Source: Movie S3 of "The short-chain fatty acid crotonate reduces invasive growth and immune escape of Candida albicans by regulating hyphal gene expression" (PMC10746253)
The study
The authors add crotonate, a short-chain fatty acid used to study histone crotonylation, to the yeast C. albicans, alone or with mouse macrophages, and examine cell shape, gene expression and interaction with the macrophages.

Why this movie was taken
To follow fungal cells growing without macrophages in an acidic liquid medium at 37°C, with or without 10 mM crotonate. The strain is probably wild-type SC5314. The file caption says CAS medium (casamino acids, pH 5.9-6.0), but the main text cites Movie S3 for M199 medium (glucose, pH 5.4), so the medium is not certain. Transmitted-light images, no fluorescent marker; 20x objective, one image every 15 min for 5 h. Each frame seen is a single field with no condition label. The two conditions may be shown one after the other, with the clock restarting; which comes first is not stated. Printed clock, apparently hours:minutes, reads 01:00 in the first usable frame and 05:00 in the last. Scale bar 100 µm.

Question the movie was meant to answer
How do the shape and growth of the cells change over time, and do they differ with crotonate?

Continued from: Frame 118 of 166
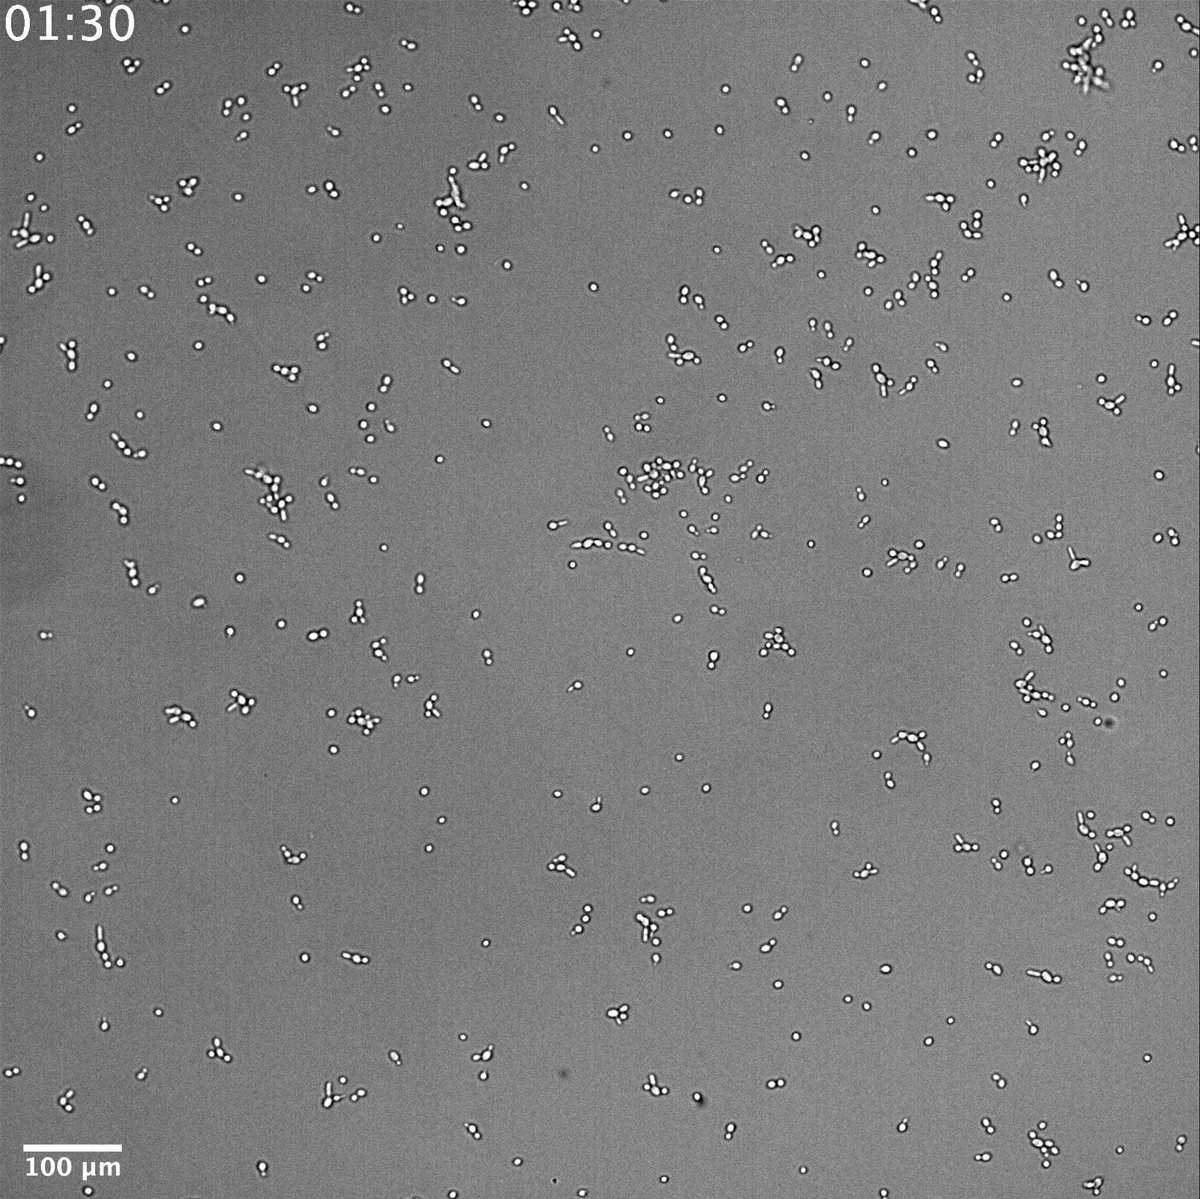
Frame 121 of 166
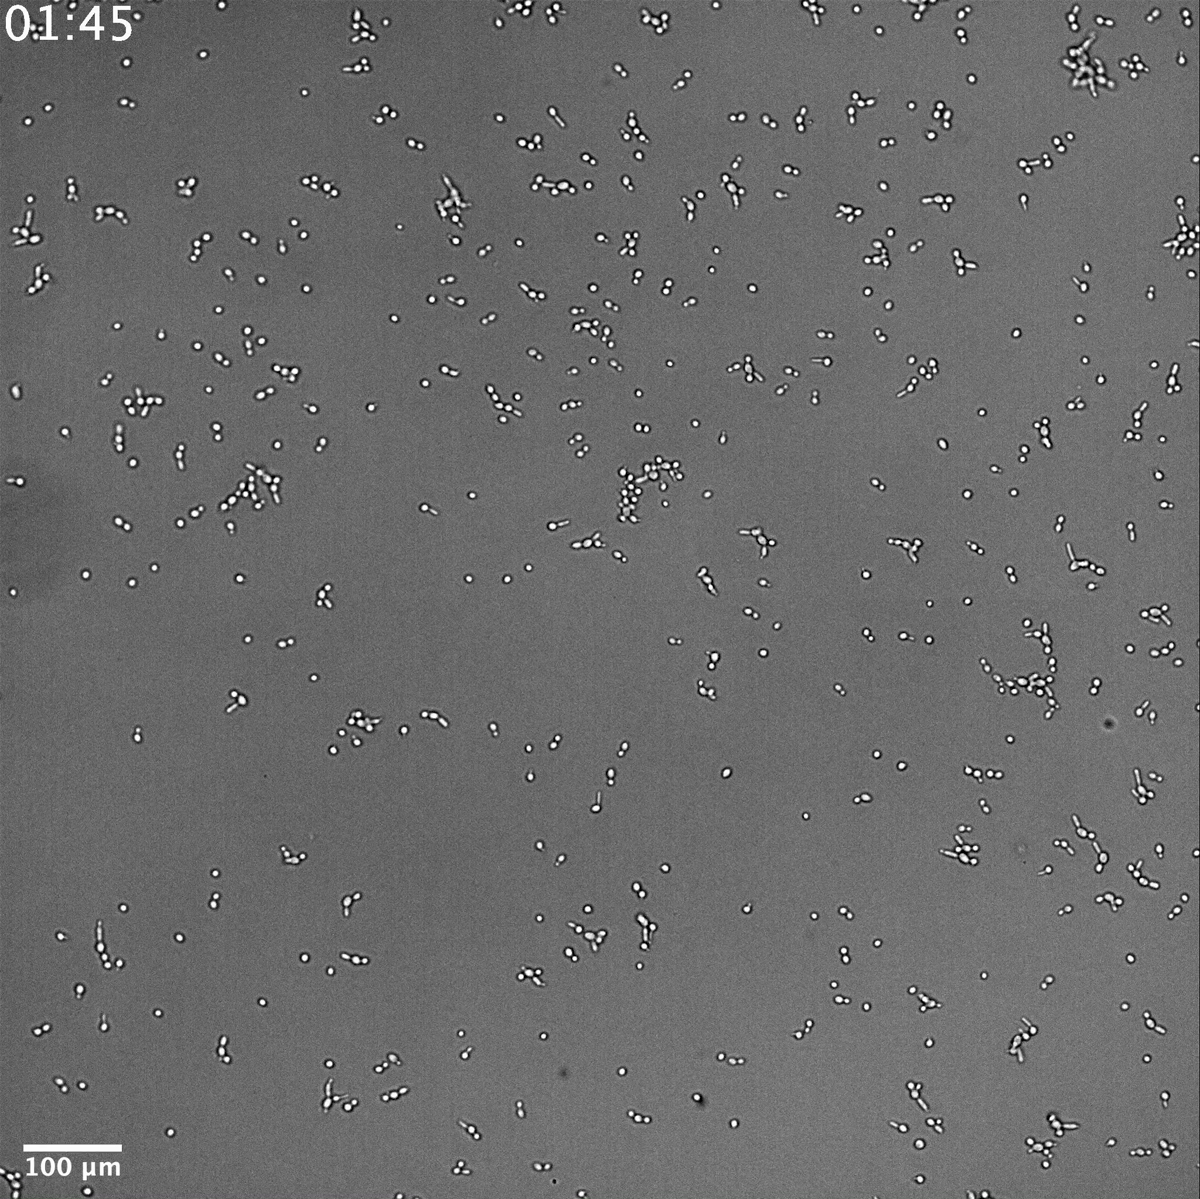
Crotonate-treated cells are still splitting their growth between slow tubes and rounded buds, so the response remains mixed rather than switching wholesale to hyphae. Most settled tubed mothers add only about 2–5 µm in this 15-minute step, and some barely change. One settled oval with a small projection has lengthened it into a narrow tube by roughly 5–6 µm, close to the lower end of the control's 6–10 µm over the same period. That weakens my suggestion that crotonate slows every tip; some cells may mainly start later.

Budding also continues: a three-cell group that kept its place seems to have gained a small bud. On another settled cell, an elongated daughter now carries a tiny projection at its end, which could be a bud on a pseudohypha-like cell or a continuing tip. Secretion is probably becoming persistently apical in only some cells. The rearranged large clusters mostly reflect drifting cells, so they cannot measure division.

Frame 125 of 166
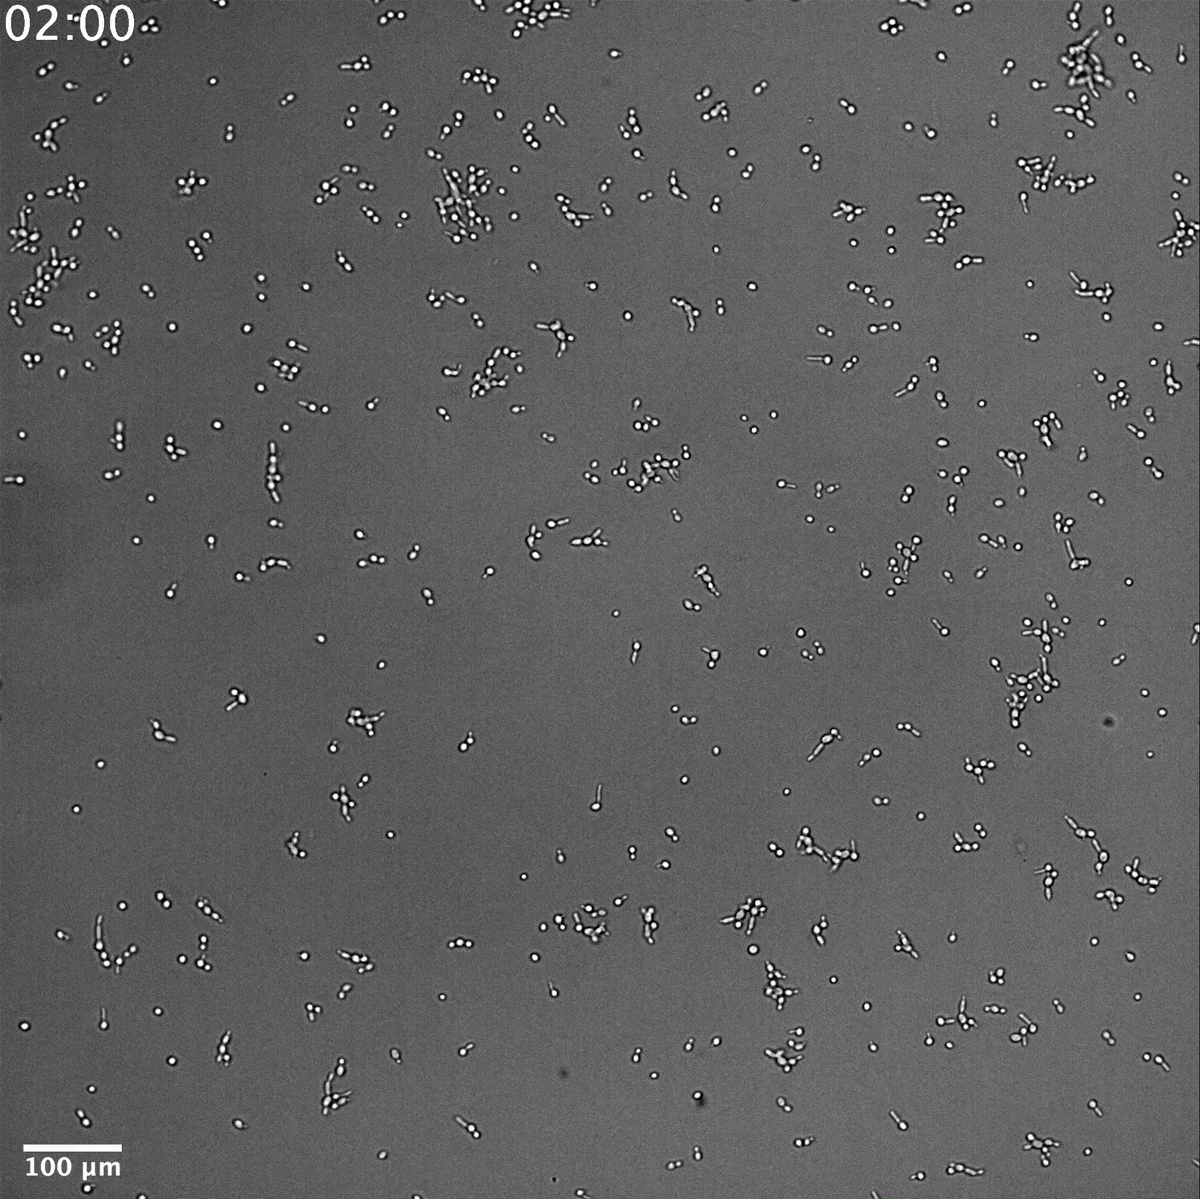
Crotonate-treated cells keep both growth modes running, and more of the settled ones now commit to a narrow tube. Several tubed cells that hold their place add roughly 4–7 µm in this step, somewhat more than the 2–5 µm typical before and touching the lower end of the control's 6–10 µm, although other tips barely advance. A settled budded cell has also put out a short narrow projection. This fits delayed and uneven initiation, with only a partial reduction in tip speed. The lag is not yet being made up: clear single tubes are about 20–30 µm, against 60–70 µm for the longest in the control at this clock time.

Budding continues beside this. One compact group and one short chain, both fixed in place, have gained small rounded outgrowths, so cells are still supplying material for new growth. Crotonate therefore probably biases where secretion goes more than it halts growth. The much larger clusters and the new long chain include drifted cells, so they do not measure proliferation.

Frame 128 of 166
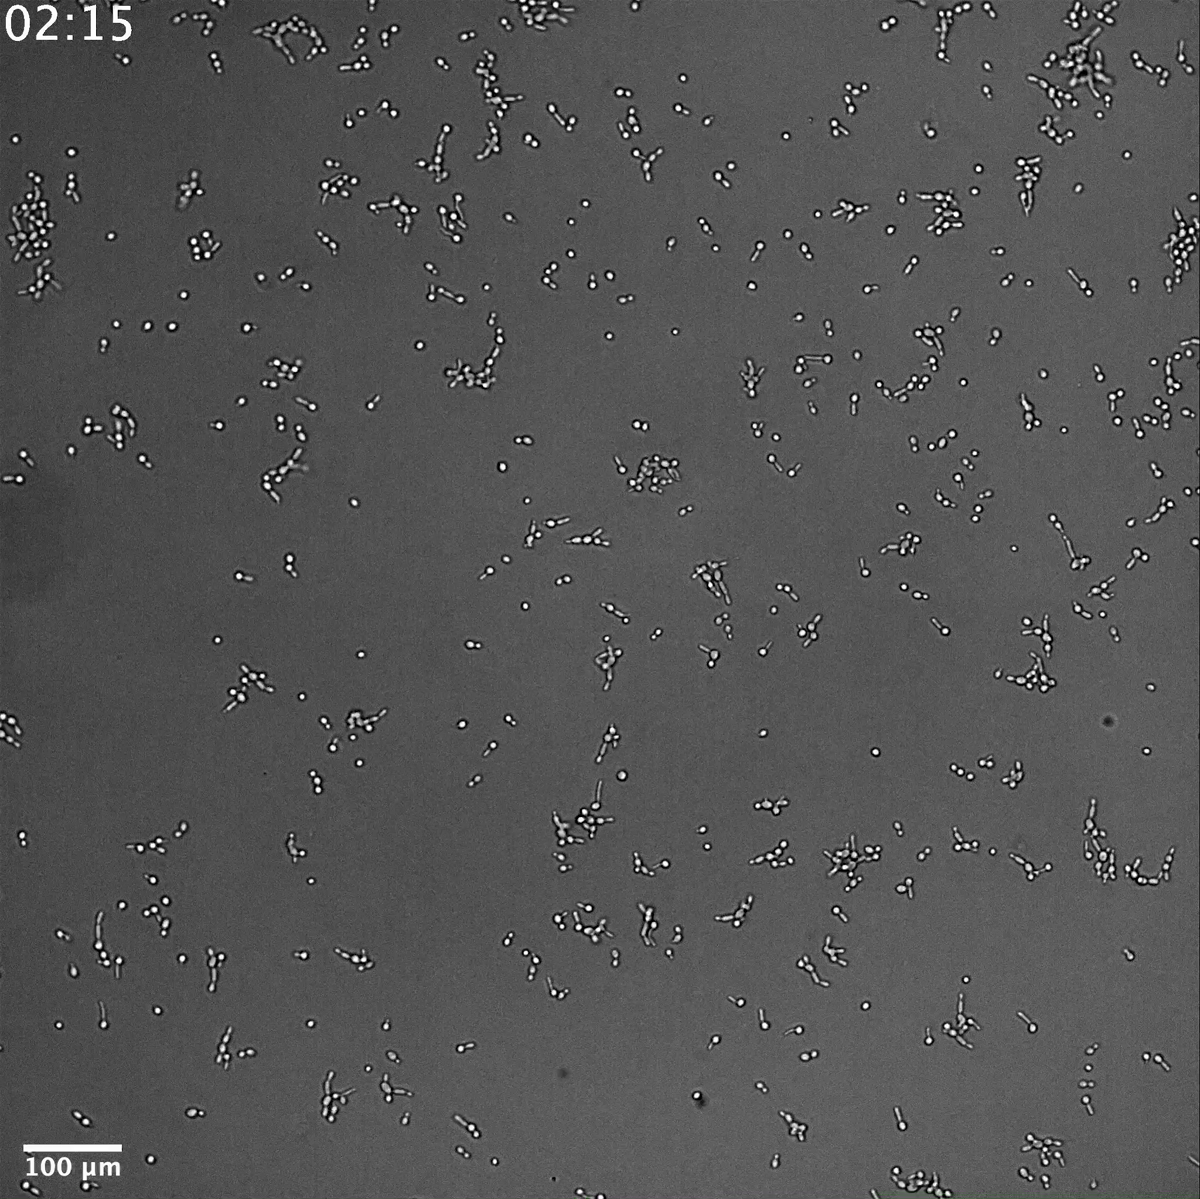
Crotonate-treated cells are still initiating tubes unevenly, but starting early does not guarantee fast extension. One settled cell with only a nub has grown it into a clear narrow tube, gaining about 6–7 µm, and another short tube gains roughly 5 µm. A lone mother whose tube was already over 20 µm adds only about 2 µm, well below the control's 6–11 µm. Late initiation alone therefore cannot explain the shortfall; some established apices also seem poorly supplied with vesicles or weakly driven by hyphal signalling.

Some multicellular groups show elongated segments joined at pinched necks, so part of this filamentation looks pseudohyphal. In other work, intermediate activity of the filament regulator Ume6 favours pseudohyphae over hyphae, so crotonate might hold some cells at a partial level of induction.

A fixed group has also gained a small bud-like projection, so new outgrowths continue to form. The new multicellular groups beside settled cells drifted in within this step and say little about division.

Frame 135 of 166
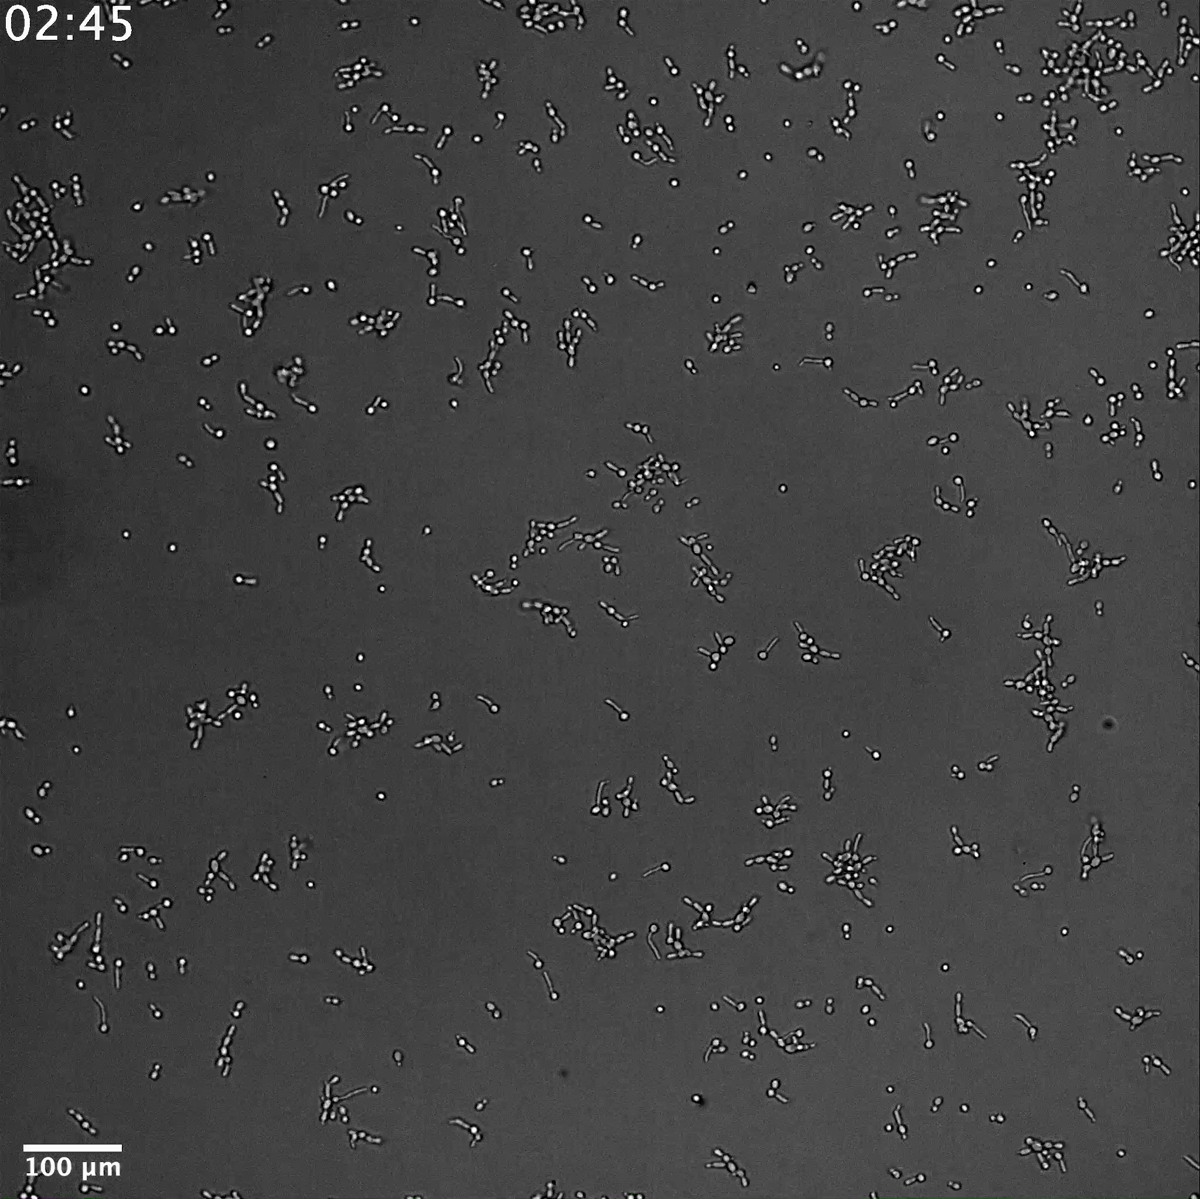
Crotonate-treated cells continue to filament slowly and unevenly, and the gap with the control is widening. Over these 30 minutes, the faster settled cells lengthen a tube by about 10–12 µm: one short projection becomes a clear narrow tube, and an established one reaches roughly 35 µm and bends. Several other tubed mothers gain only about 2–5 µm. At its earlier pace, the control would have added about 15–23 µm. The mothers barely enlarge, so apical secretion appears correctly aimed but weakly or intermittently supplied, rather than lost.

Fixed multicellular groups extend several projections at once. A radial cluster has longer outgrowths, and one settled chain has lengthened while its segments remain joined at pinched necks, further supporting partly pseudohyphal growth. Sharing growth among several sites may also limit each tip.

At least two anchored round cells form neither bud nor tube, so some may be arrested or quiescent rather than committed to yeast growth. Most new groups drifted in and cannot measure proliferation.

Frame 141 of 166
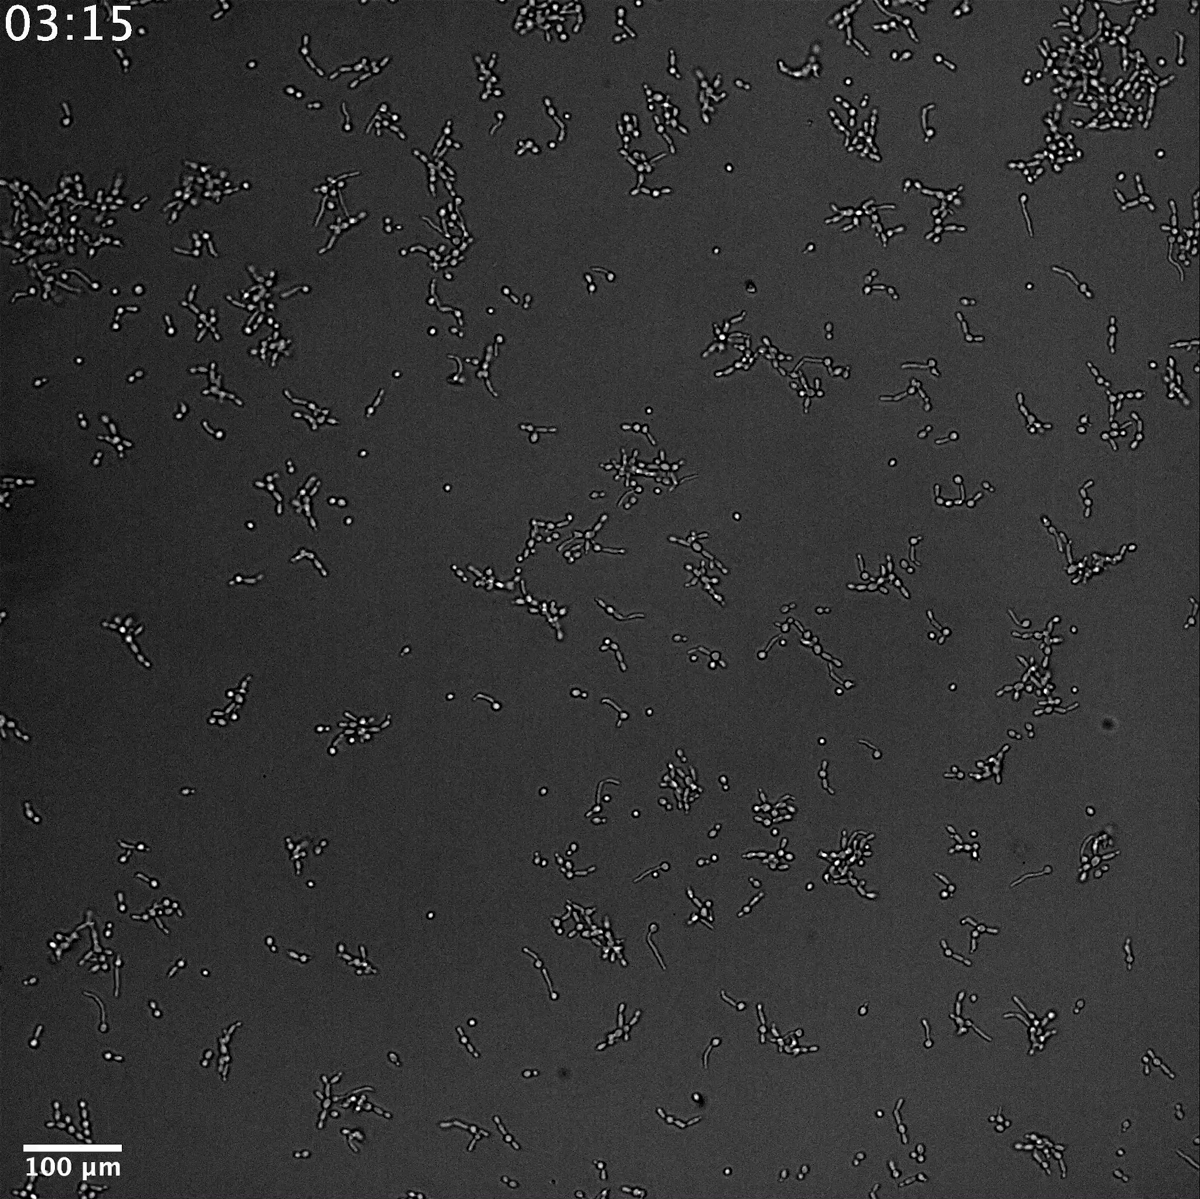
Crotonate-treated cells are still building filaments below the control pace, but their better apices have become slightly more productive. Several settled mothers add about 10–15 µm in 30 minutes, and the longest clear single tubes reach about 45 µm; one late starter has turned a nub into a narrow tube. Other settled tubes gain only about 2–6 µm. The control would have added 15–23 µm and had a tube near 100 µm at 03:00, so the lag is not being recovered.

The longer narrow, curving tubes show that persistent apical secretion is possible under crotonate. Those cells may be partly adapting to acid stress, or gradually crossing the hyphal-signalling threshold; medium pH and gene expression are not visible. Not every tube is holding that form: one short settled tube now ends in an oval set off by a neck, as a pseudohypha would. Several tubed mothers have put out a new bud or projection, and the radial cluster extends longer outgrowths, so cells increasingly divide material among several sites.

Pinched chains and an anchored round cell without a tube persist. Large clusters also enlarge as neighbouring groups drift in, so their size overstates growth.

